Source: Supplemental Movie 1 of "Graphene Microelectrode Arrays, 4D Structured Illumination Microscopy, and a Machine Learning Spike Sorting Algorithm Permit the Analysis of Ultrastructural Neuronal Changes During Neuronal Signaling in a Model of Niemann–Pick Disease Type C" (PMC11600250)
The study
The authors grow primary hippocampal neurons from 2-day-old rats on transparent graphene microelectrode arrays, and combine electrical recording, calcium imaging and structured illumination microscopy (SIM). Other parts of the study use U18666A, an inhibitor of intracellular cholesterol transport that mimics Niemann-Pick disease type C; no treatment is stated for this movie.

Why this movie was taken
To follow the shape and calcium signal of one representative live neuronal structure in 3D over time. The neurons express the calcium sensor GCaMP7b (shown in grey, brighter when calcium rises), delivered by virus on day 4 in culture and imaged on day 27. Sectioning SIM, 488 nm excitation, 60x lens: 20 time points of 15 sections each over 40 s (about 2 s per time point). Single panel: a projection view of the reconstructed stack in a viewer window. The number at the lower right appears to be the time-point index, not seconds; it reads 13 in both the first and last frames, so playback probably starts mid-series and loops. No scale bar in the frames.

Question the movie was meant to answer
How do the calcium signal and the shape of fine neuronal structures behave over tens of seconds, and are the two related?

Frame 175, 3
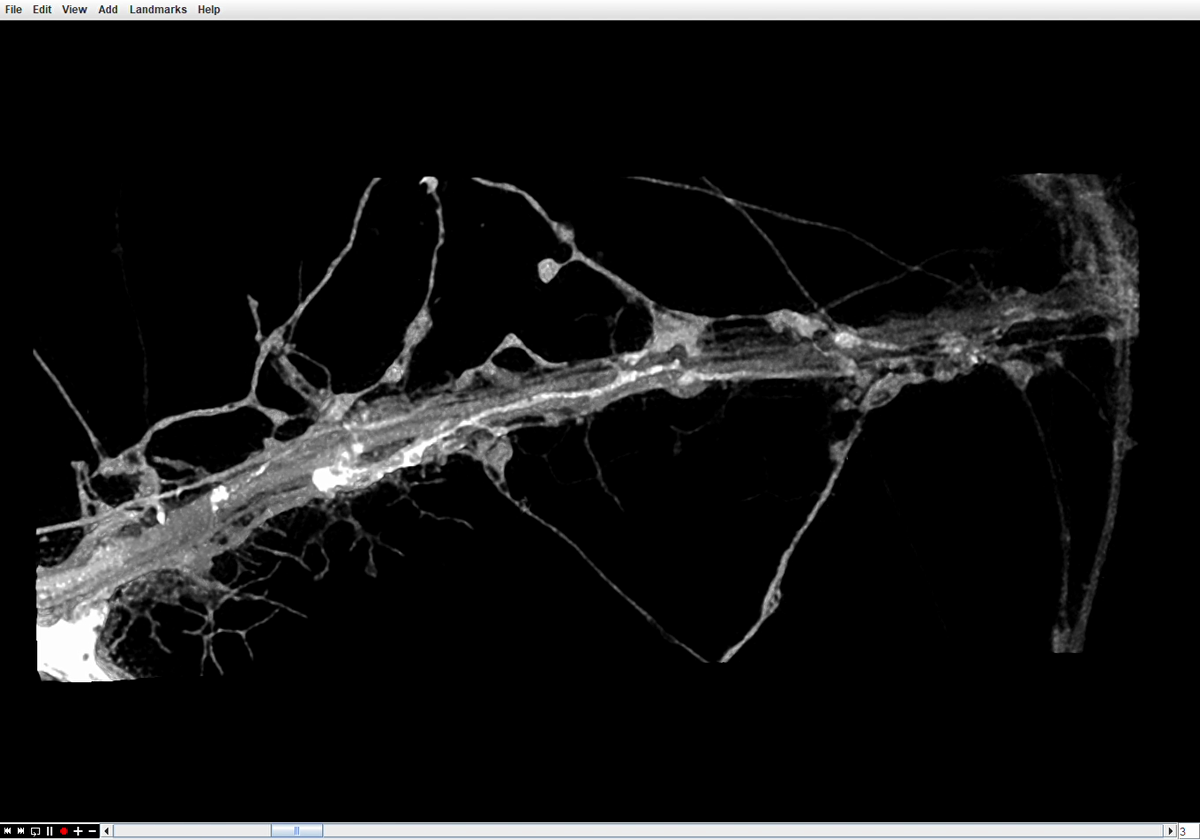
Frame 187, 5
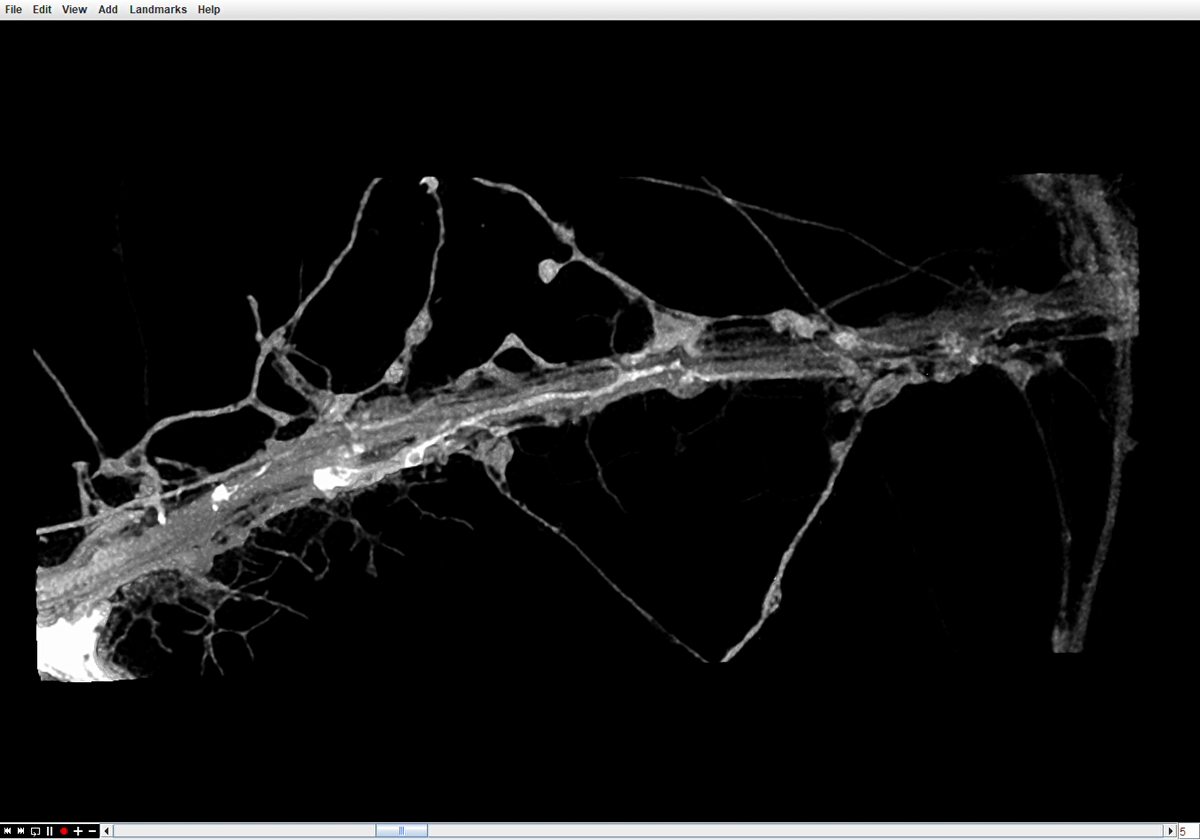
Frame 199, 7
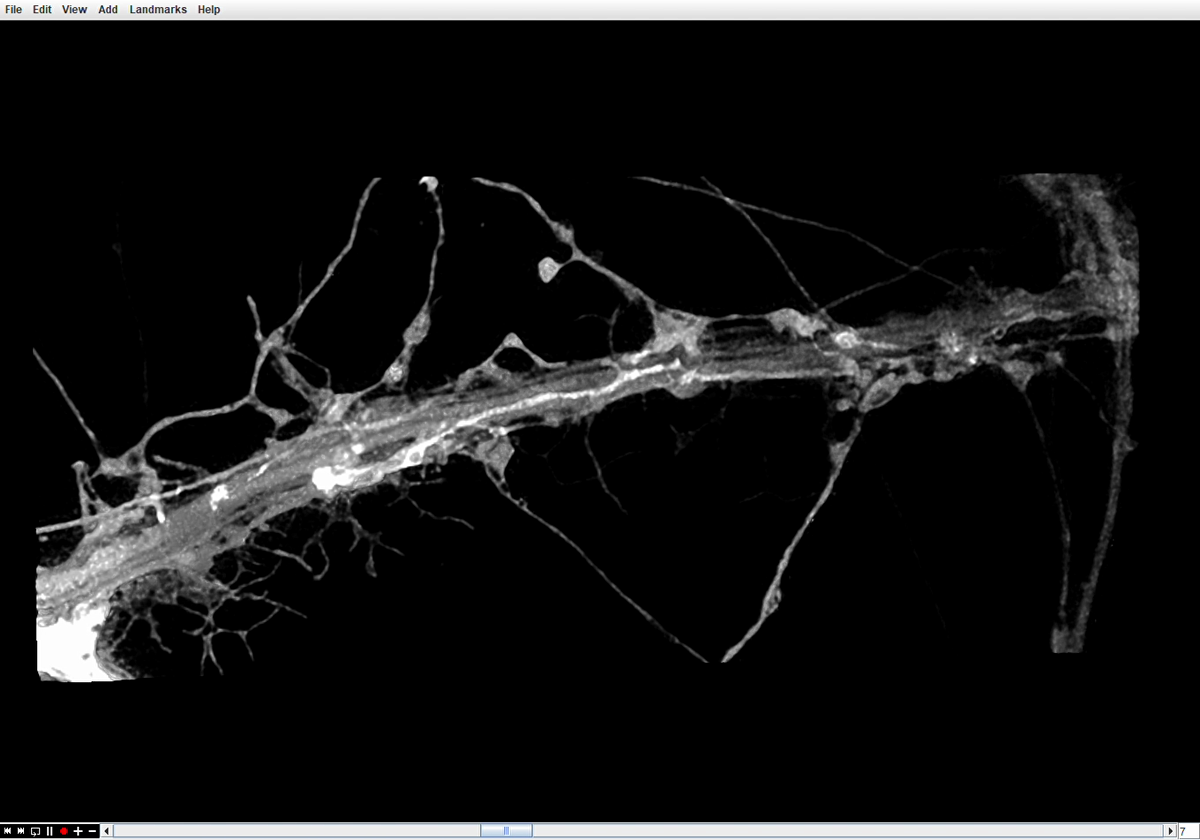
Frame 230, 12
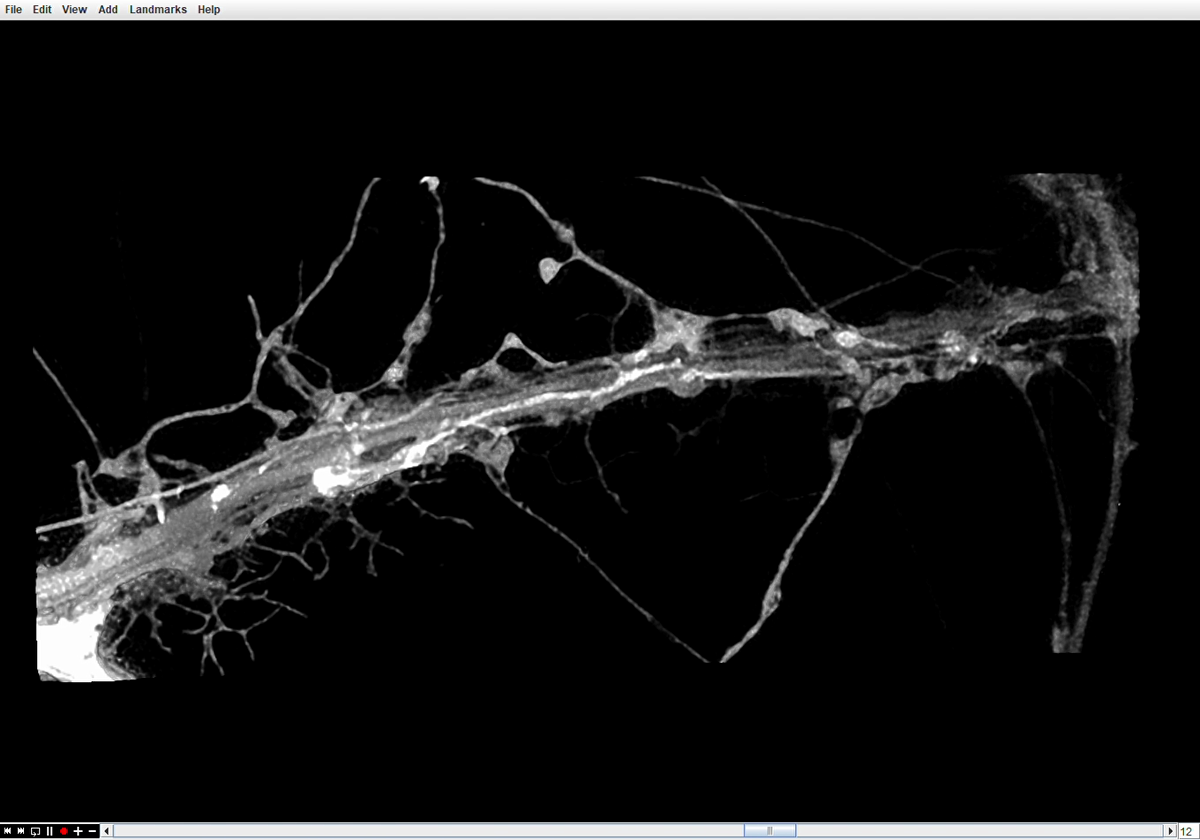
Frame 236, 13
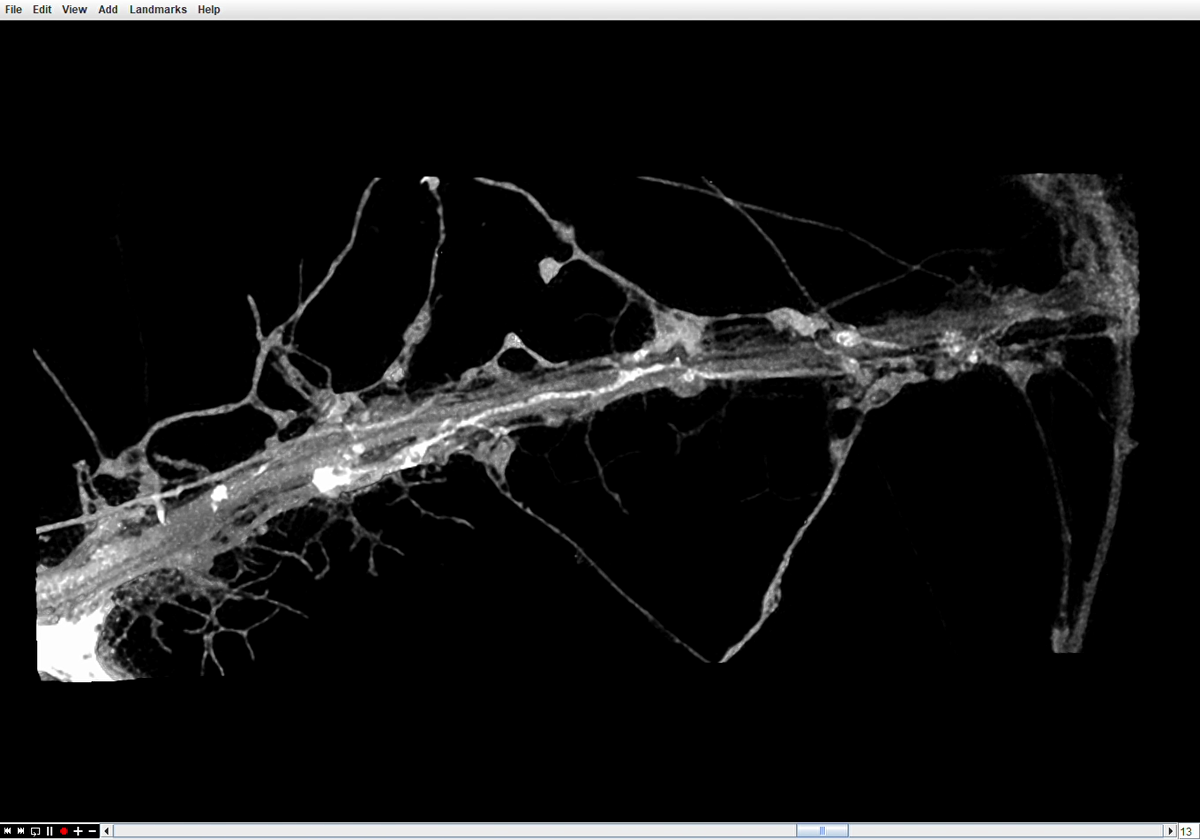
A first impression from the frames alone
One object waits at a branch base, then makes a directed stop-and-go run outward. Seen: specks marking a small object stay at the branch base from 6 to 8, lie farther out in each volume from 9 to 12, hardly move at 13, and by 18 (opening seconds of the file, frames 13-48) have covered about 40% of the visible branch. Established: motors carry mitochondria, endosomes and other organelles along neurites with pauses and reversals, and sectioning SIM replicates objects that move between exposures. Inference: a single cargo that distends or concentrates the cytosolic sensor is being transported. A calcium rise would not be expected to step along one neurite in this way. Volumetric SIM of a cytosolic calcium sensor may therefore report organelle traffic without an organelle label.

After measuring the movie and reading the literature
A small object shuttles, then travels outward
In one movie meant to show calcium and shape changes, a single tiny bright object appears to go out and back along a thin nerve-cell branch, rest near its base, and then travel about 4 to 5 micrometres outward in about 22 seconds; whether it is cargo inside the branch or something sliding along its surface is not settled.

A neuron's thin branches are supply lines: motors carry mitochondria, endosomes and other cargo along them in both directions, with pauses (established; measured in the same cell type in PMC3407799). The question was whether one small object does this in a movie made to show calcium and shape. What could not be tested comes first: with one colour and no raw exposures, neither cargo identity, motor use, nor inside versus outside the branch can be settled.

Something does move: one object, on one branch, in one movie. The file replays 20 volumes forwards and backwards, so I sorted them by content and straightened the branch. One compact group of specks passes threshold in 18 of 20 volumes. From 8 to 19 it goes from about 26 to 155 px, roughly 4.7 um in 22 s by the Fig 4b scale bar. Drift is under 2 px and seven comparison branches show no such track. The order of positions is smoother than all of 20,000 shuffles.

The first reader is right for volumes 6 to 13 but starts too late. The object is at the base at 2-3, about 1.3 um out at 4-5 with the base empty, and back at 6-8. So it made an out-and-back trip before its main run. Each site is vacated, which counts against a calcium wave. That it is the same object throughout is assumed, because it is sampled only every 2 s.

Is it inside? Positions came from signal beside the branch, so brightness on the branch is an independent check: it rises at the object in 17 of 20 volumes, failing at 4, 6 and 15. This favours cargo inside. The specks nearly all lie about 0.25 um from the axis, on either side, and SIM can invent side structures around moving things (PMC11621023). But my simulation of that artefact gave side signal of only 5-8%, at most 15%, of the object's peak, too faint for the specks seen, notably at 13. So the reader's replica explanation is not supported by my test, and something sliding along the outside stays a serious rival. I put cargo inside at about 55% and an outside object at about 33%.

The paper does not report this track; its enlarged structure is another one. The other movies could not test recurrence. The likely biology is ordinary traffic, seen once and unintentionally. Its use as a label-free transport readout is a proposal that needs raw phase images and an organelle marker.

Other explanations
1. A particle, membrane fragment or tiny protrusion sliding along the OUTSIDE of the branch: about 33% (raised after). For: specks too bright for simulated replicas; strong side signal with weak on-axis change at t13, t14, t19; hook-like shapes [17]. Against: on-axis brightening in 17 of 20 volumes; constant small offset on alternating sides; follows the branch for >100 px. An attached surface particle would also meet the last two points.
2. Two or more objects taking turns: about 9%. For: identity across t3-t4, t5-t6 and t8-t9 is assumed at one sample per ~2 s. Against: never two well-separated strong clusters at once.
3. Calcium wave or fixed varicosities lighting in sequence: about 2%. Against: signal lies outside the resting outline and goes out, back and out.
4. Pure noise, drift or playback artefact: about 1%. Against: path-order test, drift <2 px, identical repeats, no such track on seven comparison branches [4, 19, 35].

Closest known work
Nearest, PMC3407799 (opened at passages): cultured rat hippocampal axons; mitochondria 0.60 +/- 0.41 um/s anterograde, 0.59 +/- 0.35 retrograde, with pauses and no directional bias; Golgi-derived vesicles 2.1 and 1.6 um/s. Same: cell type, step speeds, pauses, two directions. Differs: labelled organelles, many events. What is left as new: only that such a track is visible in an unlabelled-organelle GCaMP SIM movie.
PMC11621023 (opened at passages): movement between raw SIM exposures gives false structures, e.g. an apparent side branch on a mitochondrion. Same: possible artefact class. Differs: RPE-1 cells, labelled organelles.
PMC6131297 (opened at passages): review; axon diameter varies with organelle distribution. Same: possible reason for travelling brightening. Differs: no live track.
PMC7105375 and PMC7478246 (openings of abstracts only, not opened): axon diameter control; lysosome and synaptic vesicle precursor transport.

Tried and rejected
Replica explanation by simulation: first version [24] gave hook-like pictures but side signal of 0.04-0.06 for steady motion and 0.26 for one random jitter run; the averaged version [36] gave 0.05-0.08 for ordinary and 0.14-0.15 for extreme movement, so it is not supported. Autocorrelation for a grating lattice: dominated by the branch [17]. Whole-field transient count: not specific [17]. Spot search in other movies: swamped [21]. Treating each off-axis centroid as exact: rejected for t15-16 and t18-19.

